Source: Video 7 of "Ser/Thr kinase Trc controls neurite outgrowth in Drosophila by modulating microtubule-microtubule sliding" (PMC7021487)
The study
The authors use Drosophila S2 cells and neurons to ask how microtubule sliding, the transport of microtubules along one another, is regulated. They study the kinesin-6 Pavarotti (Pav) and a possible phosphorylation site in it, serine 745.

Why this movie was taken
It is a knockdown and re-expression test in S2 cells. Four panels, left to right: Ctrl (control); Pav RNAi (dsRNA against a non-coding region of Pav); Pav RNAi + WT (same knockdown, with wild-type GFP-Pav expressed); Pav RNAi + S745A (same knockdown, with GFP-Pav whose serine 745 is changed to alanine, so it cannot be phosphorylated there). Microtubules carry tdEOS-alpha-tubulin 84b, a photoconvertible label. A small circle in each cell was converted with 405 nm light for 5 s; the greyscale signal is the photoconverted microtubules. Cells were plated with 2.5 µM cytochalasin D and 40 nM taxol. Spinning disk confocal, 1 frame per minute, clock 0 to 16 min. Scale bar 10 µm.

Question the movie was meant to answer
How does the converted microtubule signal redistribute over time in each cell, and does this differ between the four conditions?

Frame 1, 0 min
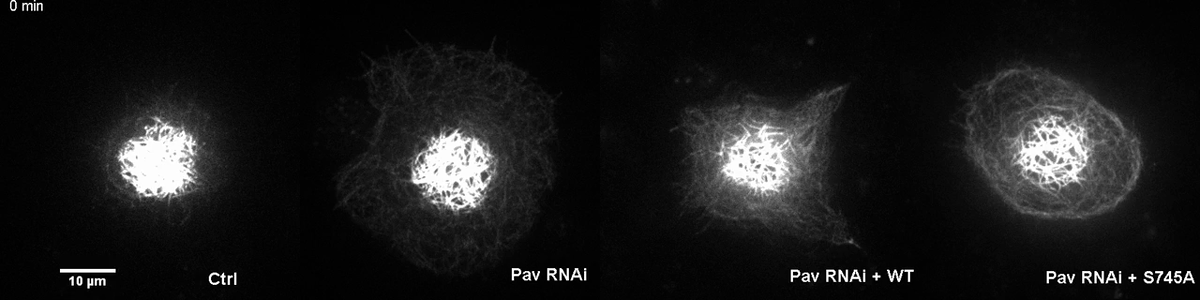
These are S2 cells whose microtubules form a dense interphase network of overlapping filaments. From earlier work in fly cells, kinesin-1 slides microtubules by binding one through its motor domain and another through its tail (PMC4739764). Pavarotti, a kinesin-6 that bundles microtubules (PMC4838857) and is best known from cytokinesis, restrains that sliding. The experiment asks whether losing Pav releases transport, and whether re-expressed Pav needs a phosphorylatable serine 745 to restrain it. Taxol at this dose should dampen microtubule turnover, so converted signal leaving the patch would mainly report moving polymer, while cytochalasin D disrupts the actin that could resist or contribute to movement.

At 0 min nearly all the strong signal in every cell sits in a compact patch roughly 13 to 14 µm across. In the Pav RNAi cell the patch is a mesh of crossing filaments, with short ends projecting past its edge, as expected when a circle of light marks segments of longer microtubules. The faint filaments beyond are probably stray or background conversion, and they reveal the cells' outlines: broad in Pav RNAi, where thin microtubules already project past the margin, pointed in the WT rescue, rimmed by curved peripheral microtubules in S745A. The broad cell could reflect failed cytokinesis, but one cell cannot show that. No movement can be judged yet.

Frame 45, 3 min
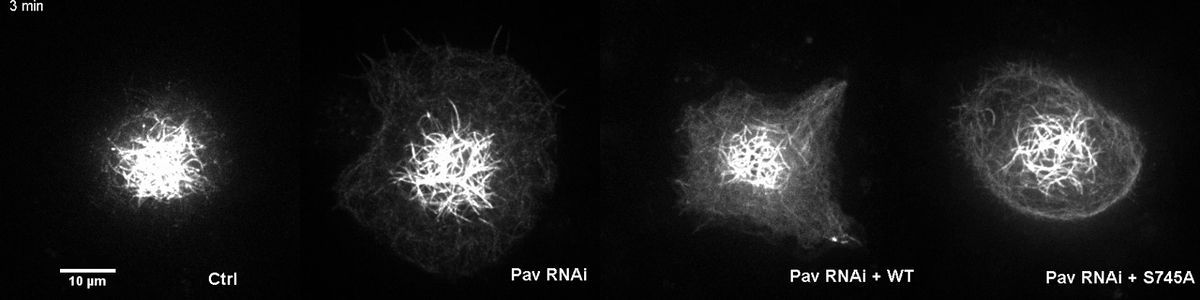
Microtubules are already moving out of the converted patch, most clearly in the Pav RNAi cell, where the patch frays minute by minute and curved filaments reach about 4 µm beyond its original edge by 3 min. The S745A patch likewise opens into a looser mesh with projecting ends. A bright, hooked filament also appears apart from the patch, near the cell margin; it may be a transported microtubule, but its path was not captured. Whole bright segments leaving in several directions fit kinesin-1 sliding better than tubulin diffusion, which would leave an even haze.

The WT rescue shows what such a haze looks like. Its signal away from the patch rises by about 40% within the first minute and then levels off, as expected if a pool of converted free tubulin spreads through the cell quickly and turnover adds little afterwards. One pointed corner of that cell also becomes much brighter, perhaps where converted tubulin joins microtubule ends. Its patch stays compact, with only a few filaments shifting at its edge, as expected if Pav crosslinks or otherwise brakes sliding. The control loosens modestly, with short ends close to its patch. Three minutes in single cells only suggests a difference.

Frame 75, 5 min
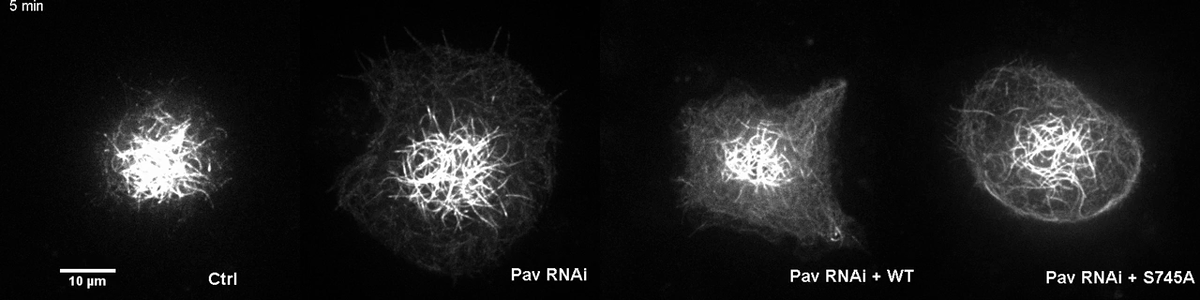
Microtubules in the Pav RNAi cell keep leaving the patch, and the patch itself is coming apart: its solid core at 3 min has opened into crossing filaments with gaps between them. Ends now reach further outward on several sides. One separate segment about 4 µm long, lying just beside the patch at 4 min, seems to travel nearly 3 µm outward in the last minute with little change in length, which is what sliding does and growth at one end does not. A bright-tipped filament on another side creeps outward by less than 1 µm per minute. Uneven speeds and strongly curved filaments suggest motors pushing long polymers that are held elsewhere, rather than tubulin diffusion.

In S745A, long filaments extend from the patch toward the cell margin. Where the hooked filament lay, a straighter one now reaches past the margin; it is probably the same microtubule unbent, though one-minute sampling cannot prove it. GFP-Pav that cannot be phosphorylated at S745 therefore still appears not to restrain transport here.

The WT rescue patch stays compact, although bright microtubule pieces at one pointed corner of the cell rearrange, so movement is limited rather than abolished. The control frays modestly, with short segments at its edge.

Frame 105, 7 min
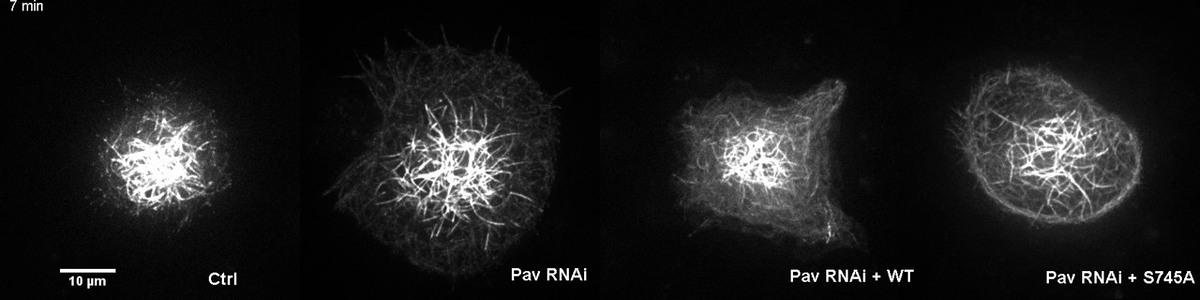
Microtubule transport continues to dismantle the converted patch in the Pav RNAi cell. By 7 min its edge is a loose array of separate segments, including straight ones lying 2 to 3 µm beyond the earlier lower boundary. Movement is uneven: one short segment beside the patch shifts by less than about 1 µm in two minutes while neighbouring filaments rearrange completely. Diffusion or general drift would not spare one filament, so motors probably engage microtubules intermittently or crosslinks hold some back. The thin microtubules that project past this cell's margin are still there, and one gains about 1 µm, perhaps pushing the membrane where actin is weakened.

In S745A the core opens further into sparse, long filaments, some approaching the margin, so this cell still resembles the knockdown.

The WT rescue patch keeps its size while its filaments reshuffle and its edge softens slightly, consistent with restrained sliding. The control frays a little further, with filaments still staying within a few micrometres of the patch, although its saturated core could hide internal movement.

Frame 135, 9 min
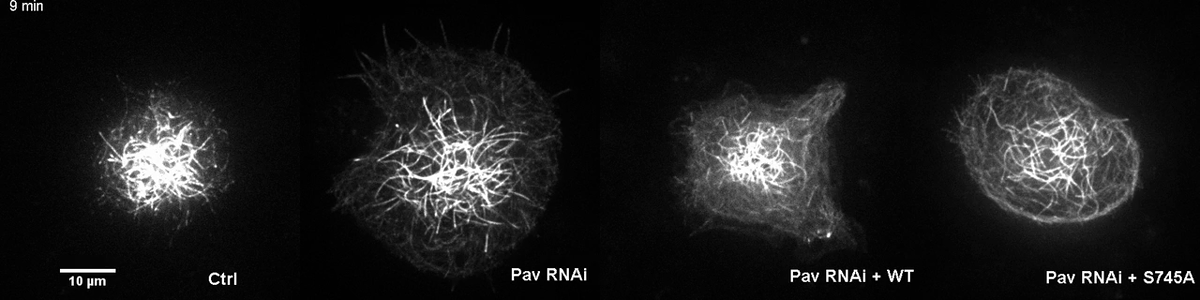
Sliding keeps spreading the converted microtubules in the Pav RNAi cell, now mostly sideways, with filaments fanning toward one margin and darker gaps opening between those left behind. The traffic is not purely outward. A short bright piece, first clear outside the patch at 8 min, appears almost 2 µm closer to it at 9 min, if it is the same one. Two-way movement is expected, because kinesin-1 sliding two antiparallel microtubules drives them in opposite directions (PMC4739764), though recoil of a bent filament could also do it. At the cell margin one thin projection lengthens by about 2.5 µm in two minutes and others gain less. In other S2 cells with disrupted actin, microtubules pushed against the membrane drive such processes, so this is probably the same force acting at the edge.

In S745A, filaments bend into arcs and loops and one reaches near the margin. Such bending probably reflects motor force on polymers pinned at other points, so the mutant still looks unrestrained.

The WT rescue now sends a few filaments some micrometres out of a still-dense core, suggesting that Pav slows sliding rather than blocking it. The control frays more than the rescue, with filaments all round its dense core.

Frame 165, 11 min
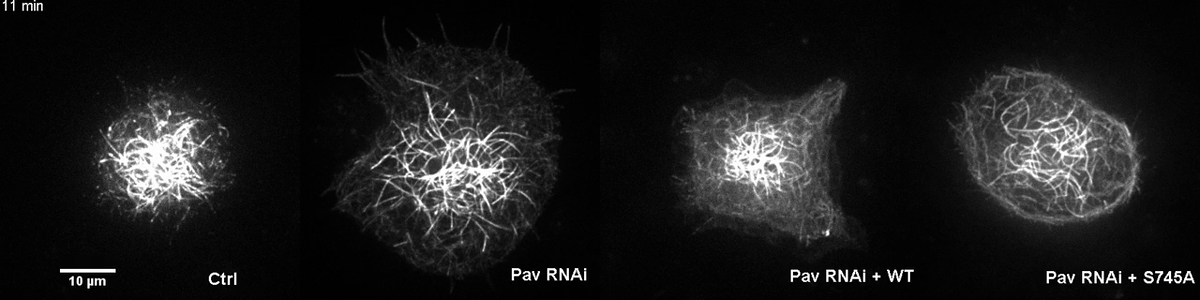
Sliding in the Pav RNAi cell now works more on individual microtubules than on the patch as a whole. A filament at one side gains nearly 2 µm outward in the last minute after hardly moving in the one before, while a long filament on another side advances about 1 µm and then stalls. Neighbours moving at different times again fits motors that engage and release locally. A dense band of crossing filaments nevertheless persists in the middle, so dispersal is incomplete; mixed-polarity sliding or remaining crosslinks could hold it together.

In S745A, the long filaments keep changing shape, with arcs sweeping toward one side and the mesh staying sparse, so the mutant still resembles the knockdown.

The WT rescue keeps its dense core while filaments at its fringe rearrange, supporting slowed rather than blocked sliding. The control also keeps its core, but short segments and bright spots now fill more of its surroundings. Some transport therefore occurs with normal Pav, and these single cells differ in degree.

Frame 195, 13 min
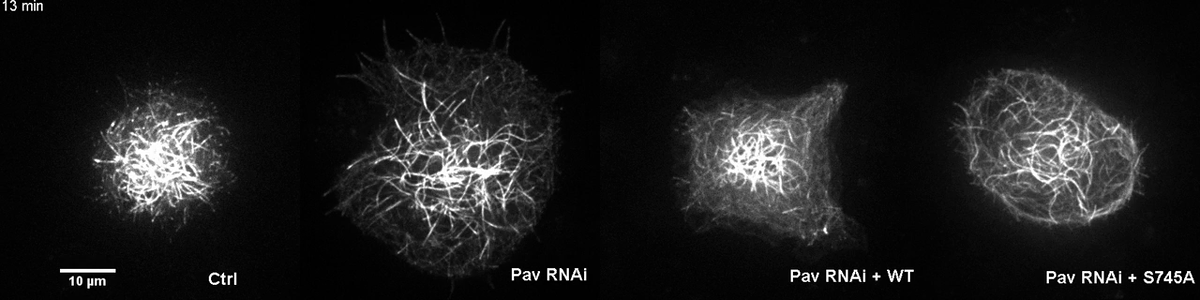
Motors keep drawing individual microtubules out of the Pav RNAi network, still in bursts. One thick filament or small bundle advances nearly 2 µm in the first minute, then stalls where its tip meets another filament, perhaps crosslinked there or short of engaged motor. A bright-tipped piece beside it follows a similar fast-then-slower course. More converted filaments now enter the lobe at one side of the cell, and others bend into long, smooth arcs, as expected if they are pushed while held elsewhere. The dense central band survives even as its surroundings empty, so probably part of the network is still held together without normal Pav.

In S745A, filaments reach the margin on opposite sides and one region curls into a ring-like loop. The solid patch has become an open mesh, still densest where it began but threaded by gaps, which strengthens the resemblance to the knockdown.

The WT rescue core loosens slightly but stays in place while its filaments reshuffle. The control also keeps a dense core, yet its fringe goes on filling and now reaches about 4 µm from the original edge. That is steady but short-range sliding with Pav present, although this cell also looks the smallest and gives its microtubules less room.

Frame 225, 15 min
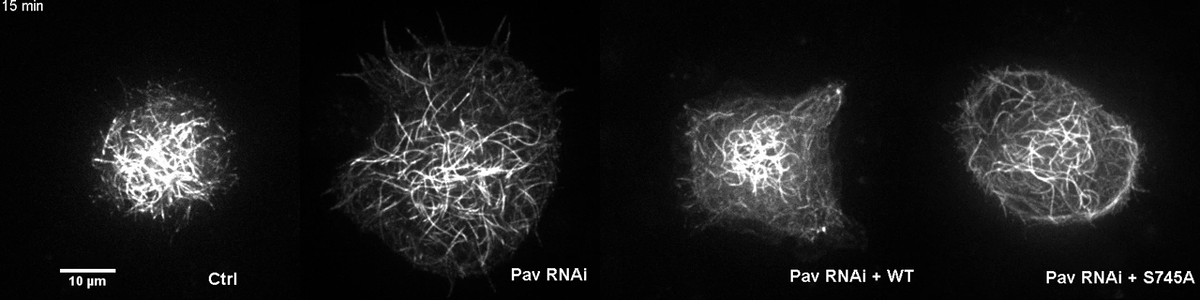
Sliding in the Pav RNAi cell now reaches the dense central band that had held out: it thins and begins to split into separate filaments, while long arcs spread through the region below it. The crosslinks or opposing forces suspected there are therefore probably not permanent. Transport still comes in bursts. A filament at the side of the network advances nearly 2 µm in the first minute, then stops or slips slightly back. A short, straight piece hardly moves at first, then travels just over 1 µm outward with little change in length, as expected for motor-driven sliding rather than growth at one end. The thick bundle beside it has thinned, probably as its microtubules slid apart.

In S745A, the ring-like loop opens within a minute into a crossing mesh, so such bends are transient, and long filaments still occupy the margin.

The WT rescue core stays in place, but more filaments now lie beyond it, including a curved one near the margin that has lengthened to about 5 µm, and a second pointed corner brightens sharply by 15 min. Restraint by Pav is therefore partial. The control core stays dense while its fringe widens further. Filaments inside these two cells still rearrange from minute to minute, so Pav appears to limit net dispersal more than local motion, as far as single cells can show.

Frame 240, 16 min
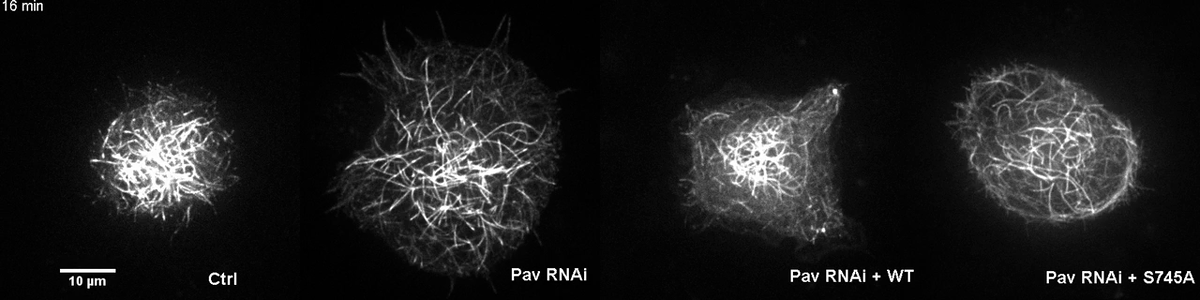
Microtubules in the S745A cell are still sliding and being bent and released in the last minute. A hooked filament is squeezed into a tight hairpin, as expected when a motor pushes on a polymer held further along. Near the opposite margin a small curl opens, leaving a longer, smoother filament that reaches the peripheral band. Another filament, previously continuous with a thick bundle, now has a gap at its base, suggesting that they slid apart, though breakage is possible. One star-shaped crossing barely moves, so some contacts still hold without phosphorylatable Pav.

The Pav RNAi network stays widely spread and rearranges as much in this minute as in earlier ones, so sliding has not run down. The control and WT rescue keep dense cores, with outside filaments covering 8% of the free area in the rescue and about 16% in the smaller control. The rescue against the knockdown and S745A therefore gives the clearest sign that Pav limits dispersal and needs serine 745. Phosphorylation is the probable reason: in the human counterpart, a phosphorylated serine binds 14-3-3, and changing it to alanine abolishes that binding and alters clustering (PMC4320110). Alanine could also impair Pav in another way, GFP-Pav levels are not shown, and quantification across many cells is needed.

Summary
S2 interphase microtubules form a mesh of overlapping polymers. In earlier work, kinesin-1 slides them along one another (PMC4739764) and Pavarotti restrains this sliding. At 0 min, converted microtubules sit in a patch 13 to 14 µm across in each cell. By 3 to 5 min, whole filaments leave the patch in the Pav RNAi and S745A cells, too discrete for tubulin diffusion. The WT rescue's haze, by contrast, rises within a minute and levels off, as free tubulin would. In Pav RNAi, individual filaments move in bursts of 2 to 3 µm in a minute and then stall, as expected if motors engage intermittently or crosslinks hold. Bends and loops form and release, probably because pushed polymers are held elsewhere. By 13 min the S745A patch is an open mesh. The Pav RNAi central band thins from about 15 min, and by 16 min its filaments span most of the cell. The WT rescue reshuffles around a dense core, and from 13 to 15 min more filaments appear beyond it. The control keeps a dense core too, but its fringe fills steadily, so sliding with normal Pav seems slowed rather than absent.

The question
Converted microtubules redistribute most in the Pav RNAi and S745A cells and least in the WT rescue, whose core is still about as wide at 16 min as at 0. By 16 min, filaments outside the patch cover about 215 µm² in Pav RNAi, 116 in S745A, 89 in the control and 60 in the rescue. Most control filaments stay within 4 µm of the original edge, against 10 µm in Pav RNAi. The control is therefore intermediate, but its cell is smaller and its patch brighter, so as a share of free area it matches or exceeds S745A. The 5, 9 and 13 min frames show the divergence, and 16 min the endpoint. The movie answers partly: the differences fit Pav braking sliding in a way that needs serine 745. It shows one cell per condition, however. It cannot show that phosphorylation itself is the cause, that kinesin-1 drives the movement, or that the two GFP-Pav proteins are equally expressed.

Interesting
1. Thin microtubules project past the Pav RNAi margin from 0 min and several lengthen, one by 2.5 µm between 7 and 9 min, before mostly levelling off. Sliding may push the membrane where actin is weakened, as in growing S2 processes (PMC4739764). Confidence is moderate, since taxol-stabilised growth could contribute. A membrane marker and kinesin-1 knockdown would test this.

2. A bright spot forms at one pointed corner of the WT rescue cell within 1 min, persists to 16 min and shifts inward by about 5 µm; a second corner lights up at 15 min. The early timing matches the spread of haze, so converted tubulin joining microtubule ends there is likely. Short transported fragments or filaments seen end-on remain possible. Confidence is low. Faster imaging with a plus-end marker, plus z-stacks, could separate these.

3. Curved microtubules line the S745A margin from 0 to 16 min while the interior reorganises. They may be long polymers bent along the cortex, or anchored there. Confidence is moderate that the band persists, low on cause. Photoconverting a piece of the band would show whether its microtubules slide, and repeating this across conditions whether Pav matters.

